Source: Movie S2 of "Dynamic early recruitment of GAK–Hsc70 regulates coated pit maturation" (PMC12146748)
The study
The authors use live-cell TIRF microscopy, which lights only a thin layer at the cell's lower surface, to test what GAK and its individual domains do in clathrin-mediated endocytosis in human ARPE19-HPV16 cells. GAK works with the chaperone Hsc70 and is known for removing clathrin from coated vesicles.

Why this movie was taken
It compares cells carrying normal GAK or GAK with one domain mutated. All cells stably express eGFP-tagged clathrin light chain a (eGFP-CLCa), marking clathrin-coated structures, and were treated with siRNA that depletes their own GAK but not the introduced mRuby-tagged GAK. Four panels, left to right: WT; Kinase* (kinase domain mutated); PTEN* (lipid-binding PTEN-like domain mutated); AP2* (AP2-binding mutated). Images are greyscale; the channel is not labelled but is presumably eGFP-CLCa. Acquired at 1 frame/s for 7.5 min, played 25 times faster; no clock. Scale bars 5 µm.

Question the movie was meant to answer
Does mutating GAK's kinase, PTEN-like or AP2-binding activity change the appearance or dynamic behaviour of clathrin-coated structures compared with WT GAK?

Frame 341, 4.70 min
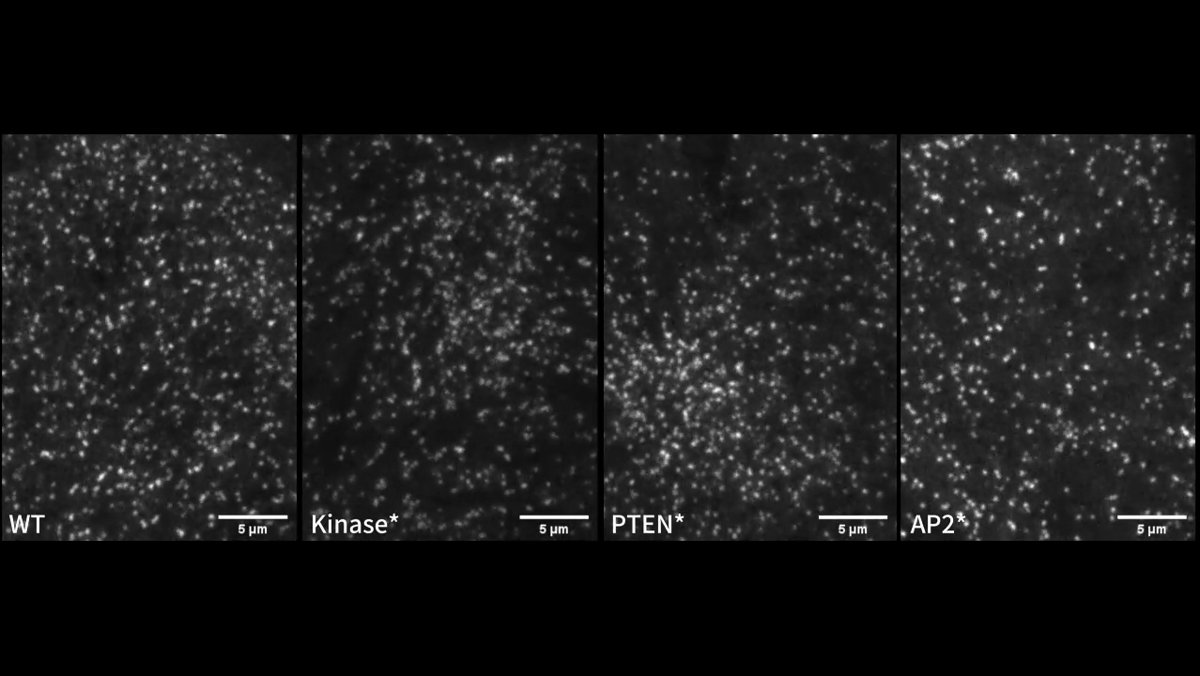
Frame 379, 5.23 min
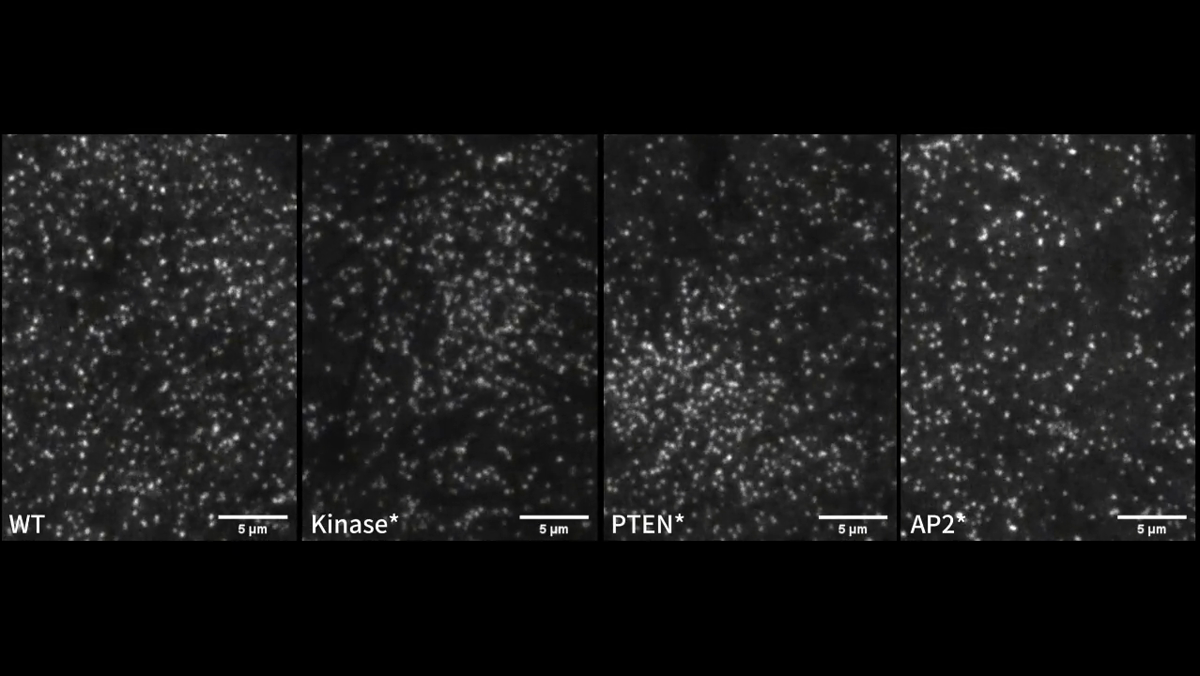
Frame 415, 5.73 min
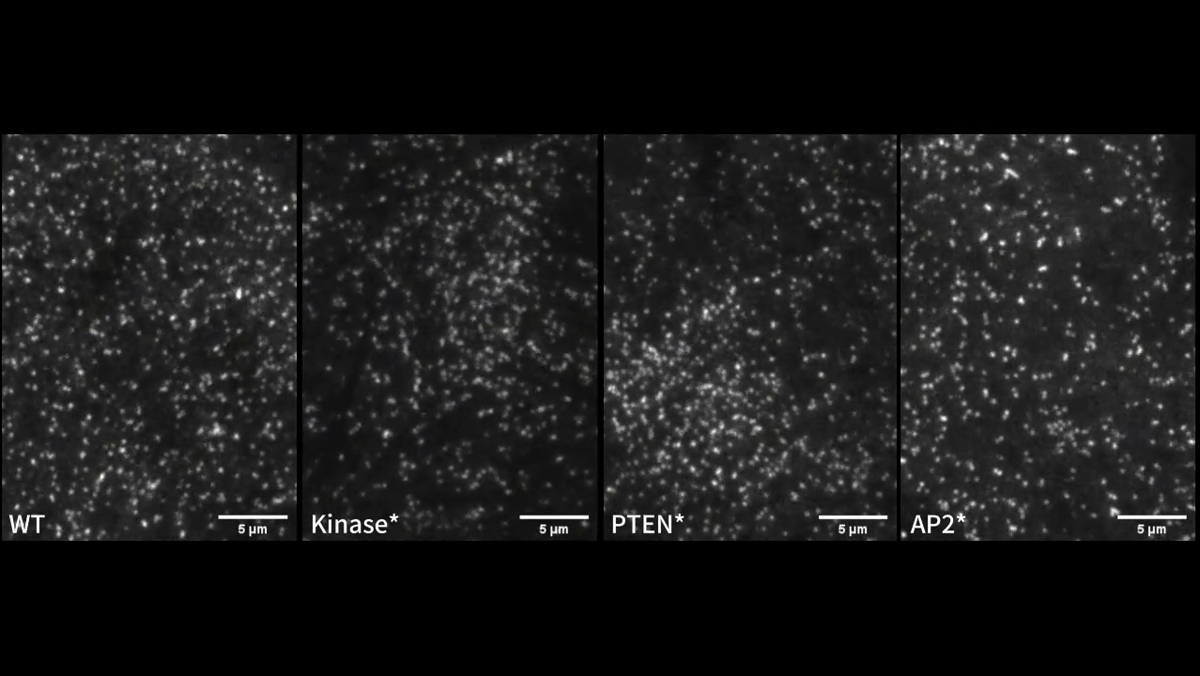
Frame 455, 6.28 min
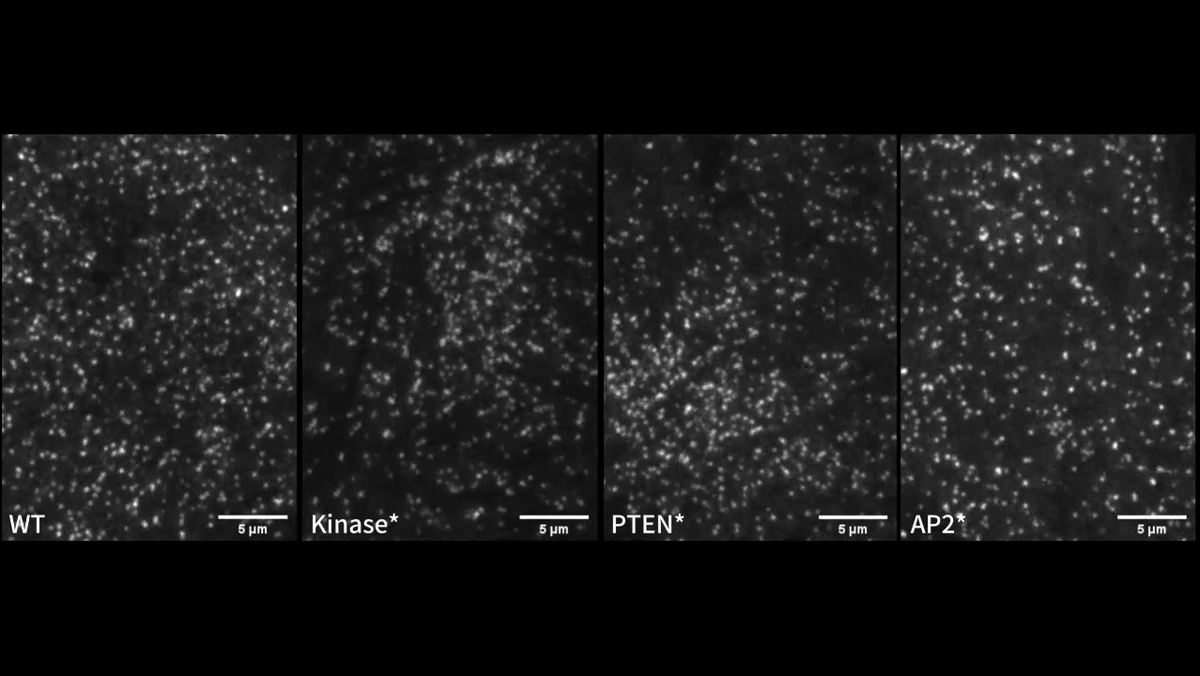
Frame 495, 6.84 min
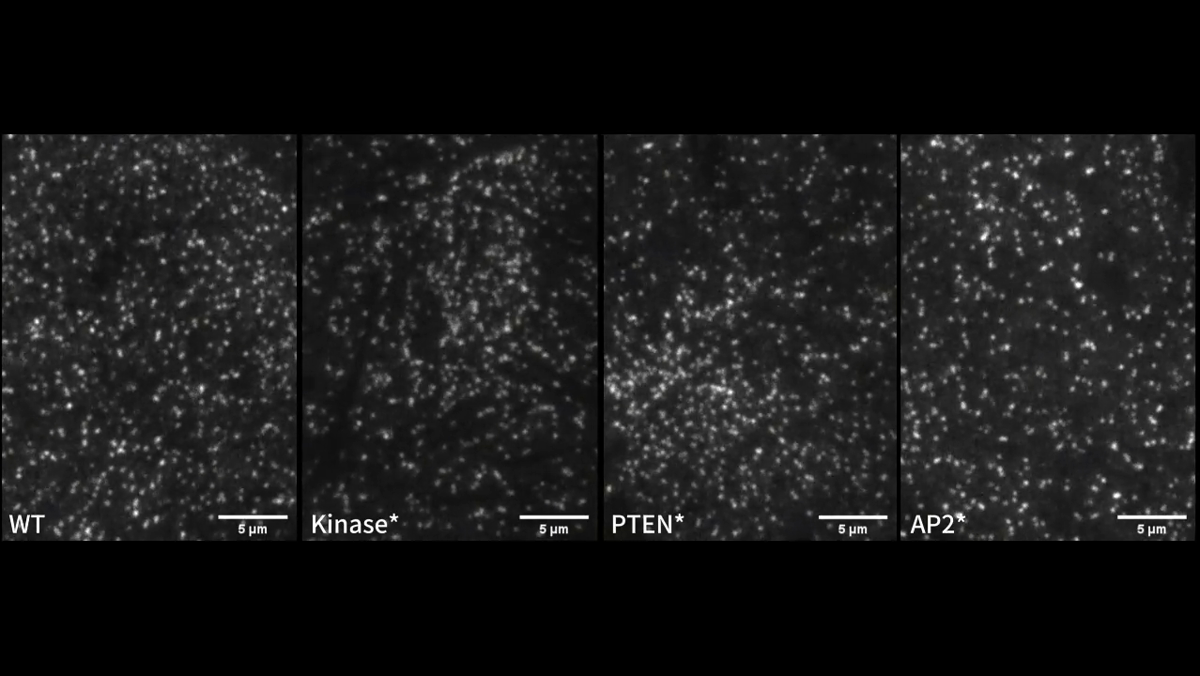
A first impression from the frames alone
A persistent nest of small, dim, tightly packed clathrin puncta in a cell whose other coats are sparse and bright. Frames show crowded, dim, partly hazy puncta at nearly the same place from 4.5 min through most of the rest of the movie. Looser groups occupy the same area at 1.7-2.4 and 3.0-3.6 min. The spots are smaller and closer together than elsewhere in this cell, and the texture looks net-like at 5.1-6.3 min. The notes mention a hazy cluster near 5.2 min and discrete puncta near 5.7 min as brief events, but the contact sheets show one lasting domain with its own coat type. Inference: it could be a membrane subdomain with frequent, small or abortive initiations, or endosome/TGN clathrin close to the membrane. The first would mean initiation frequency and coat size vary within a single AP2* cell, which complicates reading the cell's sparse, bright coats as a pure mutation effect.

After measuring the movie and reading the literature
A lasting crowd of dim clathrin pits
In one cell, a patch about 3 µm wide starts clathrin coats at roughly twice the usual rate for the whole 7.5 minutes; they are dimmer than that cell's other coats but last as long, which fits an ordinary zone of frequent coat formation better than a nest of failed coats, although its cause is untested.

Clathrin coats form on the lower surface of this AP2* cell at a low density, except in one patch about 3 µm wide in the lower middle. The first reader saw a lasting nest of small, dim, tightly packed spots. The pixels support that for one patch in one cell. After removing repeated frames, the patch holds about twice the usual number of spots in 5 of 5 time blocks. It is there from the start, not from frame 326, and is most crowded at 300-400 s.

What could not be tested comes first: there is no AP2 or endosome marker and no second TIRF angle, so surface origin and cause are inferred.

The crowding reflects new coats rather than a few permanent ones. Coats lasting 20 s or more begin at 0.95 against 0.40 per µm2 per minute. The excess beats random placement in each half of the movie and survives joining flickering fragments. Summed spot-time alone did not beat chance.

The coats are dimmer: peak contrast 51.7 against 64.7. Blurring of neighbours explains a minority of this. But isolated spots have equal integrated signal, peak amplitude does not differ significantly within either half, and another, less crowded zone of the same cell is equally dim. So smaller coats are not proven, and a busy zone and a dim zone may simply coincide.

The reader's lifetime test goes against an abortive nest: 66 against 61 s for coats over 20 s, and short-lived ones are a smaller fraction (0.37 against 0.50). Internal clathrin is less likely, since the spots are discrete, nearly static and of normal width, but it is not excluded.

I read it as a zone of frequent initiation. Clustered initiation appears in 8 of 8 distinct cells across three movies, though empty areas inflate the test in some. The pairing of crowded and dimmer holds over the whole movie in 1 of 8.

The reader's wider caution, that one cell's sparse bright coats should not be taken as a mutation effect, is sound and already met: the paper reports no AP2* difference in initiation rate, lifetime or maximum intensity. None of its six figures, and no passage read, maps variation within a cell. The nearest opened paper, PMC2731173, describes smaller, sequential hot spots as bright as isolated pits. What is left as new is scale and dimness, in one example chosen by eye.

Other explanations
1. Abortive-initiation zone (about 10%). For: dim coats, many starts. Against: short tracks are fewer (0.37 vs 0.50), lifetimes equal or longer. Crowding may join tracks (spacing 6.7 px, link limit 3.5 px), so not excluded.
2. Endosome/TGN clathrin (about 10%). For: hazy look; 10th-percentile background slightly higher in every block (33-40 vs 32-35), which overlapping spots would also give. Against: normal width, low movement, discrete spots. Decisive test (AP2 marker, TIRF angle) cannot be run.
3. Membrane farther from the glass (about 10%): dims spots, but does not explain more starts; background is not lower. Cannot be tested.
4. Flat lattice/plaque producing buds (about 5%): net-like texture fits; but signal is dim, resolved and turning over, while plaques are brighter (PMC2731173).
5. Crowding or file artefact alone: came out against. Chance pairing of two ordinary features (a busy zone and a dim zone) is quite possible: about 4% of windows are as dim.

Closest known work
Nearest, opened: PMC2731173, coated pits, hot spots and plaques on adherent surfaces. Same: preferred sites with repeated, otherwise normal pits. Differs: their hot spots are sequential pits within <500 nm, as bright as isolated pits; here the zone is about 3 µm, with many simultaneous, dimmer coats. It cites Gaidarov 1999 (spatial control of coated-pit dynamics) and Ehrlich 2004; neither opened. What is left as new: only the scale and the dimness, in one patch.
PMC7192580 (DASC; opened): coats vary widely in intensity and lifetime even when productive; no spatial map in the passages read.
PMC9054013 (FCHO marks initiation sites), PMC4215538 (FCHO loss gives clustered lattices): abstracts only.
Nunez 2011 on hotspots is recalled by title; not returned by search.

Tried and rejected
Drift, saturation, bleaching, repeated frames. Crowding as sole cause of dimness. Flicker fragments counted as new starts. Summed spot-time against random placement was NOT significant (7.38; random mean 6.50, 99th percentile 7.93); starts were. Short-lived nest: not supported. AP2*-specific clustering: rejected, 8 of 8 cells cluster. In the first version WT late-half clustering was p=0.08; after joining fragments p<0.02. Checks failed and were redone.

